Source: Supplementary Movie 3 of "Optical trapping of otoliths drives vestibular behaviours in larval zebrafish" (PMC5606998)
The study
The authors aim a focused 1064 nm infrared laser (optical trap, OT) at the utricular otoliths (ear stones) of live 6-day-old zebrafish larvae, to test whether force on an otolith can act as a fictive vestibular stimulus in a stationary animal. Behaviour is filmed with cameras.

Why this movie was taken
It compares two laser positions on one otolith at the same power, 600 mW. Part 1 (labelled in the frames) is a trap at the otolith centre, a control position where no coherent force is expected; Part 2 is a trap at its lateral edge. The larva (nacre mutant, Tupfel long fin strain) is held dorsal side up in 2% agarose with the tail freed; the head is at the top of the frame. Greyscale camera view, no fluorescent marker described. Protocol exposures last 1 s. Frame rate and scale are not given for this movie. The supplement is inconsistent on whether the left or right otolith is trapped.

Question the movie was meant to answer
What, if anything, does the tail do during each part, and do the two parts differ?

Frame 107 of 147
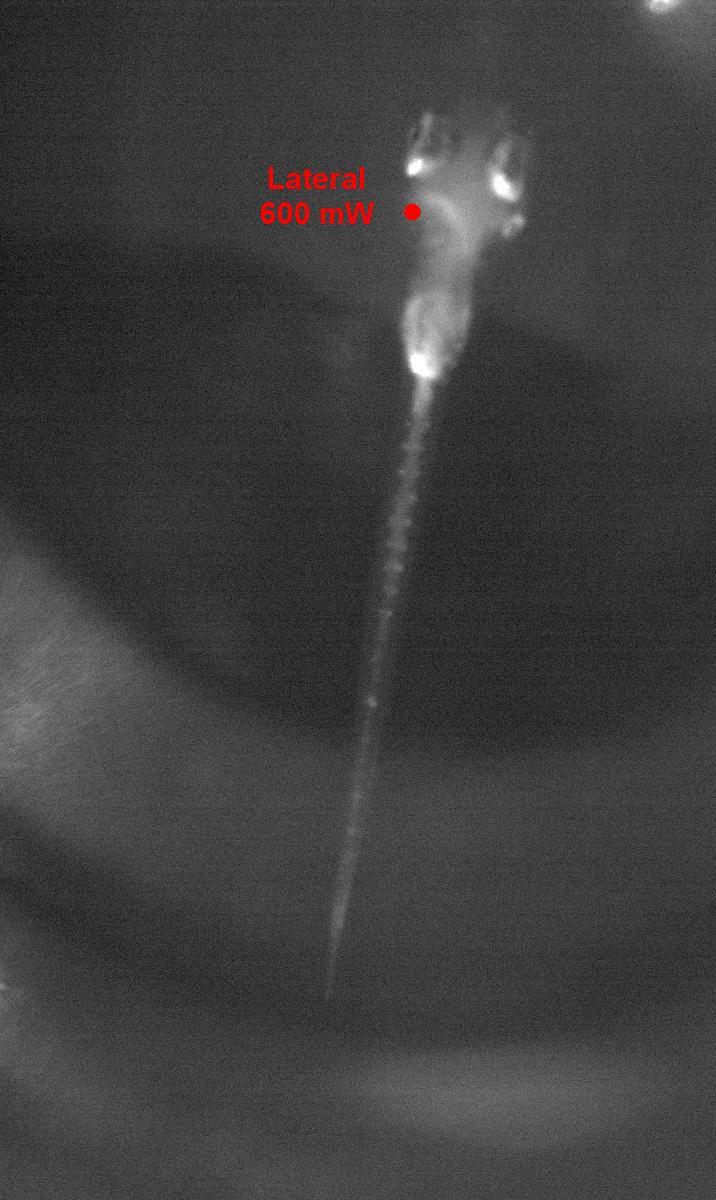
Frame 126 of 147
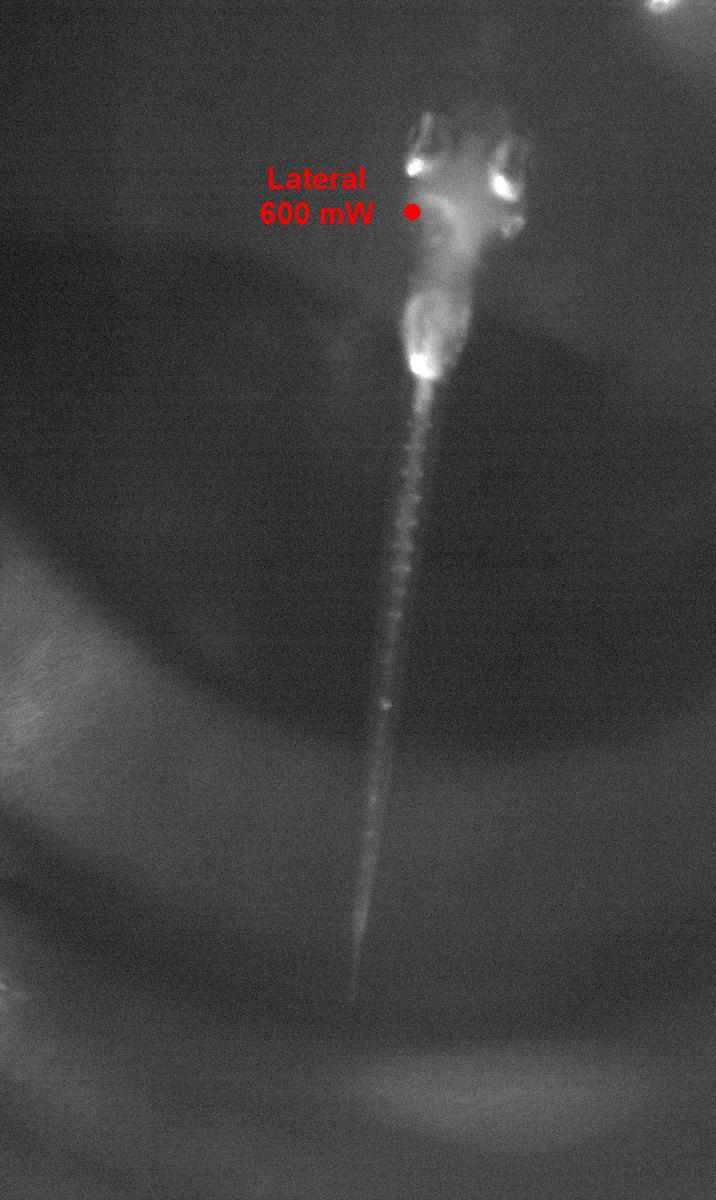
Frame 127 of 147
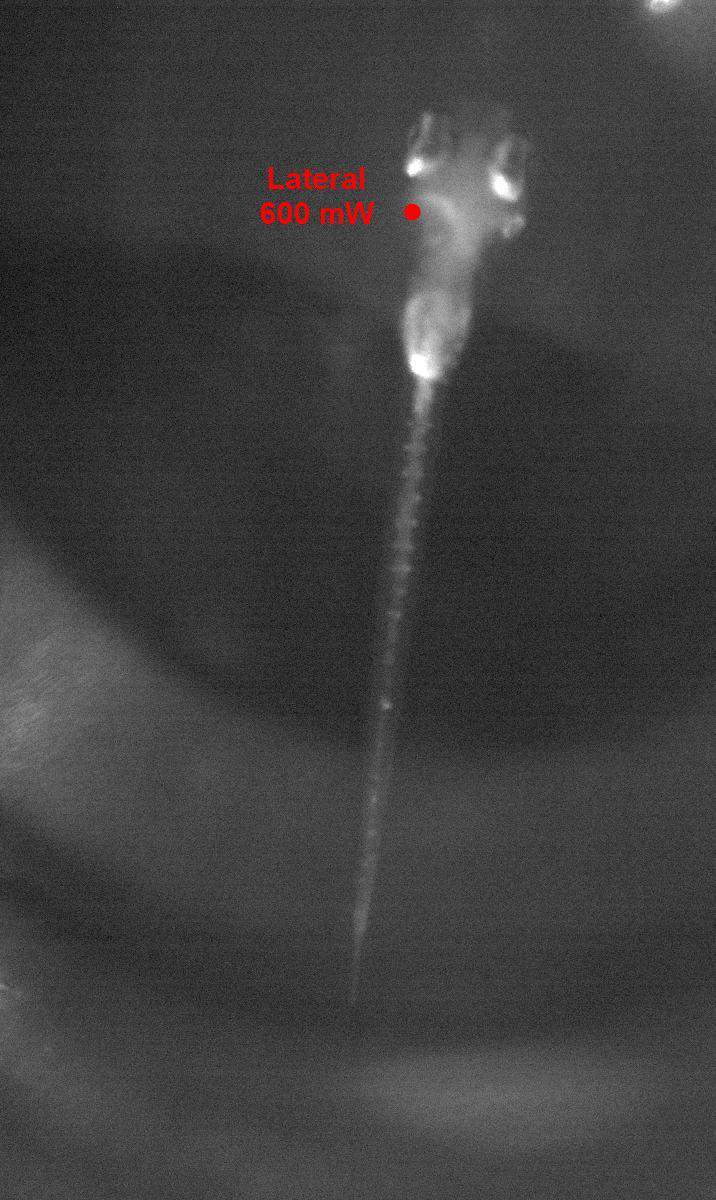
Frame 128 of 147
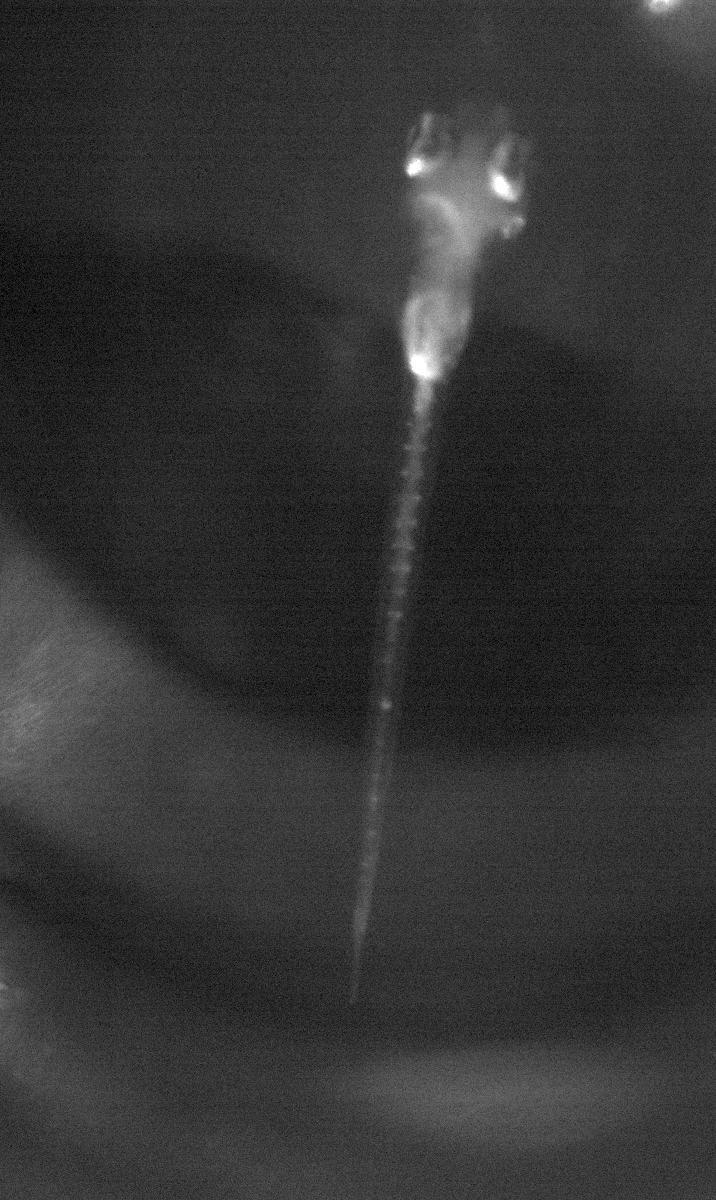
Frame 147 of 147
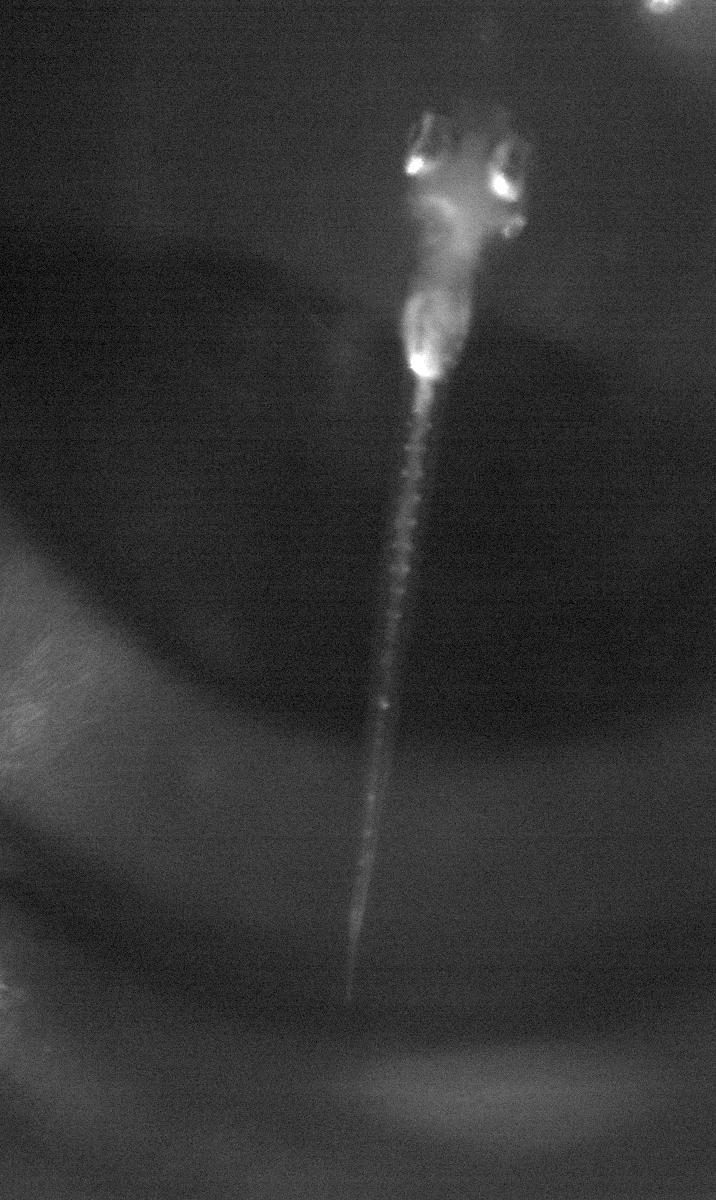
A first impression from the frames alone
Two brief flicks with a slight forward body jerk appear only after the edge exposure. Frames: at about 133-136 the tail base eases back, the body jerks slightly forward and the tip swings past its earlier extreme. A similar event starts in frame 147, about 13 frames later. None is seen in Part 1's live frames or earlier in Part 2. Neither flick coincides with laser-off, and both swing further toward the side of the existing bend. Inference: they may be aborted swims released by the stimulus and riding on the postural tone, an attempt to correct a perceived roll, or chance. The movie ends during the second.

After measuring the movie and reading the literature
Same fish also flicks before one laser exposure
The two small tail flicks with a forward jerk seen after the laser pushed the edge of a zebrafish larva's ear stone are real, but in one other trial of the same fish similar flicks begin just before the laser comes on (1 of 9 before, 2 during, 6 after), so they are more likely its own twitches than a response to the edge push, although this is one fish and the cause is untested.

What would settle the cause was not available: flick rates before a fish's first trap, in sham trials, and at full camera speed. What follows concerns one larva.

After the edge exposure it does make two abrupt small movements. At frames 133-135 the tail base eases back, the eyes and swim bladder jump forward, and the distal tail swings to 2.82 degrees, past its previous 2.50. A second starts in the last frame without passing the old extreme. The steps are at least ten times the frame-to-frame noise in Part 1, the background is still, and no frame repeats. None occurs in Part 1 or earlier in Part 2. The observation stands.

A link to the edge stimulus is not supported. Supplementary Movie 4 shows the same animal mirror-imaged: tail and head correlate at 0.92 and 0.95 when flipped, about 0.26 when not. In its Part 2, with the trap on a medial edge, the fish jerks forward nine times: 1 of 9 before the laser, 2 during, 6 after, at a level rate within that trial. A lateral-edge trap at the same power in Movie 4 Part 1 gives none. So flicks appear in 2 of 5 trials of this fish, and in 1 of its 2 lateral-only trials. The kick is to the same body side in 11 of 11 events, with the bend in Movie 3 but against it in 6 of 6 post-laser events of Movie 4. It is therefore not simply added to the postural bend.

Several measurements cut the other way. Only one of eleven events is pre-laser. Pooled over five trials, the rate after laser-off is about 2.4 times that before, though it rests on two trials. In Movie 4 the bladder excursion roughly doubles after laser-off, and the three earlier events peak a frame later. Movie 3's eye jerks exceed eight of the nine in Movie 4, and its spacing is longer. The Movie 4 background is noisy.

The paper treats spontaneous swimming within a second of the trap as off-target, which a reviewer questioned. Fig 3e appears to plot the Movie 4 flicks, including one before laser onset. Supplementary Fig 4 Fish 1 has features at the times of the Movie 3 flicks, but other bumps and a lower peak weaken that match. Swims evoked by the trap come near its onset.

On balance (about 70%), these are spontaneous weak swims or struggles by this fish. Stimulus release and carry-over from earlier trials remain open. Late bumps in this larva's tail curves should be read with caution.

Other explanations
1. Bouts released by the edge stimulus (the reader's main idea), about 15%. For: both flicks follow the exposure; 0 in Part 1; flick rate over the fish's five trials is higher after laser-off (8 of 11 events); the paper's 600 mW edge traps evoke forward swims in nearly 90% of trials (Fig 3d). Against: those swims are marked at about 0.2 s after onset (Fig 3b); of this fish's 2 lateral-only trials, 1 has flicks and 1 does not; the 1 dual-trap trial has none; similar flicks precede laser onset in a medial-trap trial.
2. Lasting raised arousal or irritation from repeated trapping, carried over the 9 s gaps, about 15%, and it may overlap the best reading (the percentages are not exclusive). For: random trial order, flicks in only 2 of 5 trials. Against: nothing decisive; not testable here.
3. Corrective roll response riding on the postural bend, under 5%. For: same side as the bend in 2 of 2 Movie 3 events. Against: opposite to it in 6 of 6 post-laser Movie 4 events.
4. Stage vibration, splice or compression, under 3%. Against: Movie 3 background still, frames unique, body parts move differently. Movie 4 background is less well constrained.
5. Direct response to laser-off, under 5%. For: Movie 4 bladder jerks double in size after laser-off. Against: flick 1 is about 6 frames late and flick 2 about 20; 3 of 9 Movie 4 events come before laser-off.

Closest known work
- Nearest, opened: PMC5606998 (the source). Same: the same fish; forward swims evoked at edge-trap onset; spontaneous swimming near a trial as an exclusion class; Fig 3e appears to plot such flicks. Differs: no remark on them. Left as new: only the note that late flicks occur in Movie 3 and that Movie 4 shows the same mirrored fish.
- PMC10006170 (opened at passages): vestibular bend reflex in larvae, including head-embedded ones; fish occasionally swam during roll-tilt trials and those were set aside. Same: slow bend separable from swims. Differs: real tilt; no late flicks in the passages read.
- Not opened, search summaries only: PMC13678715 and PMC12667949 (swimming to regain posture), PMC7705743 (optical forces on otoliths as sound).

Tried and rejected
- Tip template tracking with a 20 px window saturated; replaced by row-by-row ridge tracking.
- Small background patches jittered by 0.5-2 px; replaced by a large-patch gradient fit and a fixed spot. In Movie 4 the fit remains noisy.
- The first same-fish score was wrongly normalised (above 1); replaced by normalised correlation.
- Movie 2 late steps rejected as matches: eye steps at f77-87 and f348 have no bladder or tail jump; the f66 bladder step persists without a tail kick.
- Supp Fig 4 Fish 3 as the source of Movie 3: has the 2 s upturn, no bump near 1.4 s, but is not excluded.
- Corrected from my first draft: Movie 4 eye steps span -0.38 to -0.85 px, and its jerks are similar but not 'nearly identical'.

